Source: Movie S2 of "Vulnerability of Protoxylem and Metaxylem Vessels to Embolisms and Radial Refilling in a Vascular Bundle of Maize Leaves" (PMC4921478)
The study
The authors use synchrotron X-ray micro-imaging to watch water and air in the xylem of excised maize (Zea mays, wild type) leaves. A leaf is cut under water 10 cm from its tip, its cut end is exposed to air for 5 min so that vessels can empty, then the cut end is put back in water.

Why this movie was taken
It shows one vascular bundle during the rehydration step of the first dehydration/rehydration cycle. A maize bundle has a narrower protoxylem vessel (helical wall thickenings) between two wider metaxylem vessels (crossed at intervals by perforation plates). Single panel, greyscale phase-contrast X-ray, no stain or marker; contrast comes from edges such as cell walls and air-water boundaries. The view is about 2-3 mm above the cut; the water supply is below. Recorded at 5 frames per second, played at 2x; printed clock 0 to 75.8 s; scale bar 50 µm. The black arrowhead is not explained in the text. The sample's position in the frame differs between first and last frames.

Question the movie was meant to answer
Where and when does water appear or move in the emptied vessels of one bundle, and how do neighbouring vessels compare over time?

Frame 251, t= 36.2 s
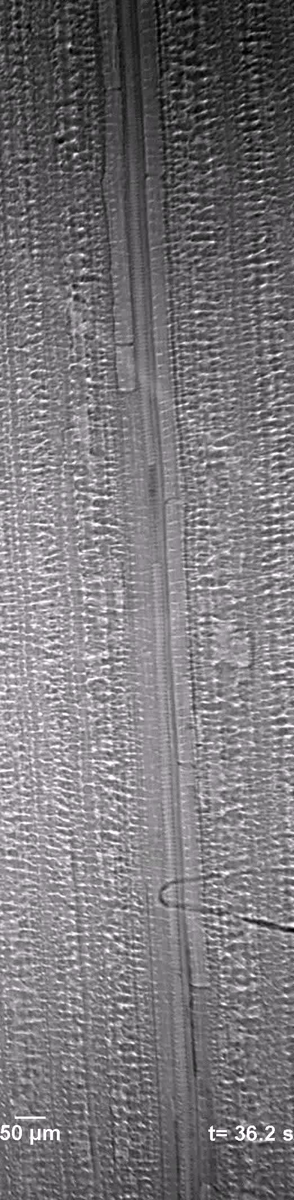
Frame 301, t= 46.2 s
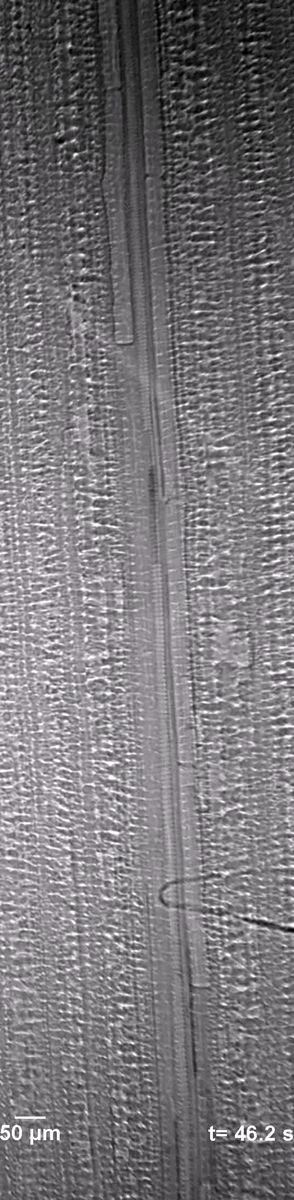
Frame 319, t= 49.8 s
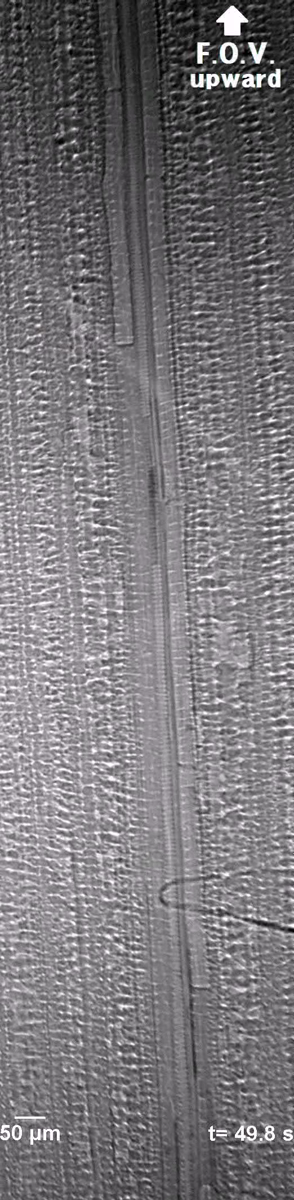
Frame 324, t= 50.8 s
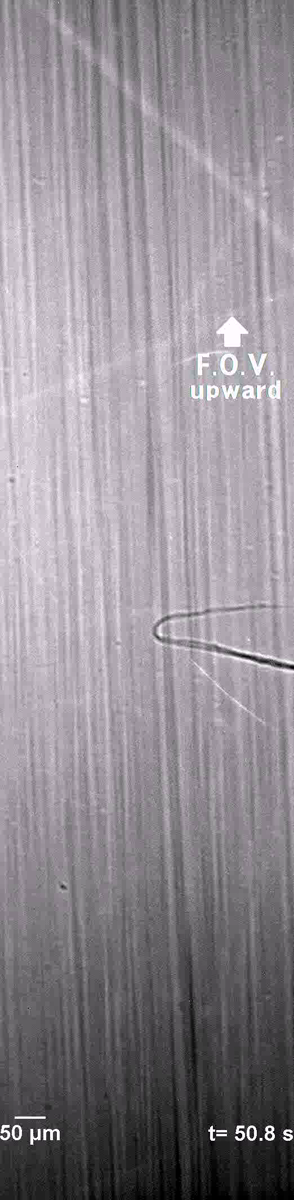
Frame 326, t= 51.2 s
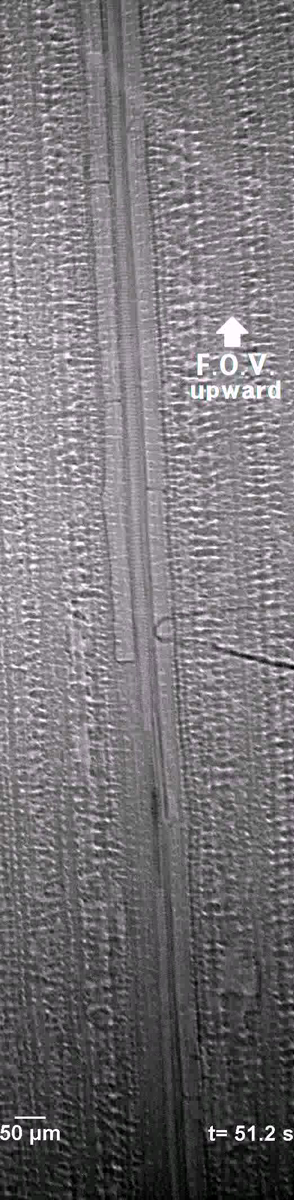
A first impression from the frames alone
A narrow conduit apparently empties to gas during rehydration, as the neighbouring protoxylem starts to fill again. Seen: within one 0.2 s step at 43.6 s a thin strip turns pale over roughly 700 µm and gains sharp dark walls in part, which is how gas-filled lumens look here. In the same step the lower end of the protoxylem's upper gas-filled stretch starts to fade after being fixed since 20.0 s. The strip stays pale for more than 20 s. Inference: water and gas changed places between two conduits, with the gas boundary moving at about 3.5 mm/s or more. This is odd because capillarity should hold water in the narrower conduit. Emptying it would need raised gas pressure in the protoxylem, an easy gas entry point, or a strip that is really an intercellular space or lacuna. Refilling of one conduit could thus cause embolism in another. A beam-induced gas release is also possible.

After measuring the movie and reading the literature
Gas bursts through fine tubes linking leaf veins
Once, in one re-watered maize leaf, a branching set of very fine tubes that seems to join one vein to its neighbour filled with gas within about a fifth of a second, and a stalled water column in the larger tube beside it began to grow in the same frame; whether one caused the other is untested.

A maize leaf with emptied xylem was being re-watered. In this bundle the left metaxylem refilled from below, pausing at perforation plates, while the narrower protoxylem filled in three bursts. The paper calls this ping-pong refilling.

At 43.6 s (frame 288), once in this movie, something else happens. Difference images reveal an H-shaped set of fine lines: a long strip beside the protoxylem, two shorter strips, a kinked cross-link, and a second longitudinal line about 140 um away. Each part is at baseline in frame 287 and present in 288. Across frames 100-318 no other step comes close: 0.56-0.75 at the event, at most 0.07 elsewhere. Nothing moved. The lines gain bright cores and dark flanks, opposite to water entry in the same movie. They last to the end of this field and, by a local fit, probably to the end of the movie, although a cruder alignment disagreed for two parts. The first reader saw only one arm.

The geometry is that of a transverse vein joining two parallel veins. I infer that fine tracheary elements, invisible while water-filled, embolised together. The tension of a cut leaf and a gas entry point would suffice. No section, pressure reading or beam control exists, so air spaces and a beam trigger remain possible.

In the same frame the protoxylem's upper boundary, still for 23 s, moves again, 4.4 s after the metaxylem stopped. Rough volumes overlap, but the fine lumens are near the resolution limit. Displaced water feeding the protoxylem is therefore possible, not shown.

Several results oppose that cause. Only 1 of 3 protoxylem fillings has a network event. The first began two frames after the metaxylem stop, with no network step. The third put a 405 um column in place in one frame step with no visible source. The other movies show no such event, 0 of 2, and the paper's Figs 2 and 3 show delayed protoxylem filling elsewhere. Order within frame 288 is unresolved. I put the causal reading at about 40%.

The paper does not report the event. Its arrowhead marks the protoxylem column; Fig 4A skips the moment; Fig 4B's height plot shows the delay but its volume plot hides it. A review already states that cavitation pushes water into connected conduits, and maize studies say fine or transverse conduits are hard to see. What is new is one filmed case, during rehydration.

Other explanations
1. Network event and Px resumption share a cause, or the Px change triggers the network, or they coincide (about 60% together, against displaced water). Pure chance seems unlikely (one network event falling in the onset frame of one of three Px fillings), but shared cause and reverse order are open.
2. Intercellular air spaces rather than xylem (about 12%): would show the same contrast; geometry argues for veins but there is no section.
3. Beam-induced gas release as trigger (15-20%; not exclusive with embolism): imaged for more than 43 s; no shuttered control; not seen in S1 and S3.
4. Water entering rather than leaving (about 5%): polarity is opposite to known entries.
5. Image artefact (<2%): checks.

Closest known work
Nearest: PMC3633935 (Brodersen & McElrone review, opened by passages): states that after cavitation the gas expands and forces water into connected neighbouring conduits. Same principle; not a film, not maize, not during rehydration.
PMC4921478 (source, opened in full): same movie; only alternate refilling.
PMC4861012 (maize X-ray embolism, opened by passages): embolism counts; says many narrow vessels and tracheids cannot be distinguished in X-ray images and asks for higher time resolution.
PMC12050386 (maize optical method, opened by passages): transverse and minor veins often hidden, so not assessed; no leaf refilling seen.
PMC12282127 (leaf vein embolism model, opened by passages): in ferns or monocots like palms a single embolism can propagate unrestricted to more of the network.
PMC10022613 (Eucalyptus small-vein cavitation under drought, opened by passages) and PMC6331423 (perforation-plate model channel, opened by passages): less close.
What is left as new: one filmed case, by X-ray, of what looks like fine xylem linking two maize veins embolising in one frame during rehydration, in the same frame as a neighbouring refilling step. Search covered open-access titles and abstracts only.

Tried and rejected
Drift, splice and overlay. Codec ramp checked with a known Mx fill, which ramps likewise, so the gradual climb is not biology. Looked for a repeat at Px filling 1 (168-172), the Mx resumption (245) and the second Mx stop (266): network template steps within +/-0.05 against 0.56-0.75 at the event; Px filling 3 (431) by difference map only. Registration of the second field: first attempt wrong, second global one gave negative persistence for the cross-link and side line, local one positive. One combined script returned nothing and was rerun (33, 34). Emptying speed and order of parts: not resolvable.

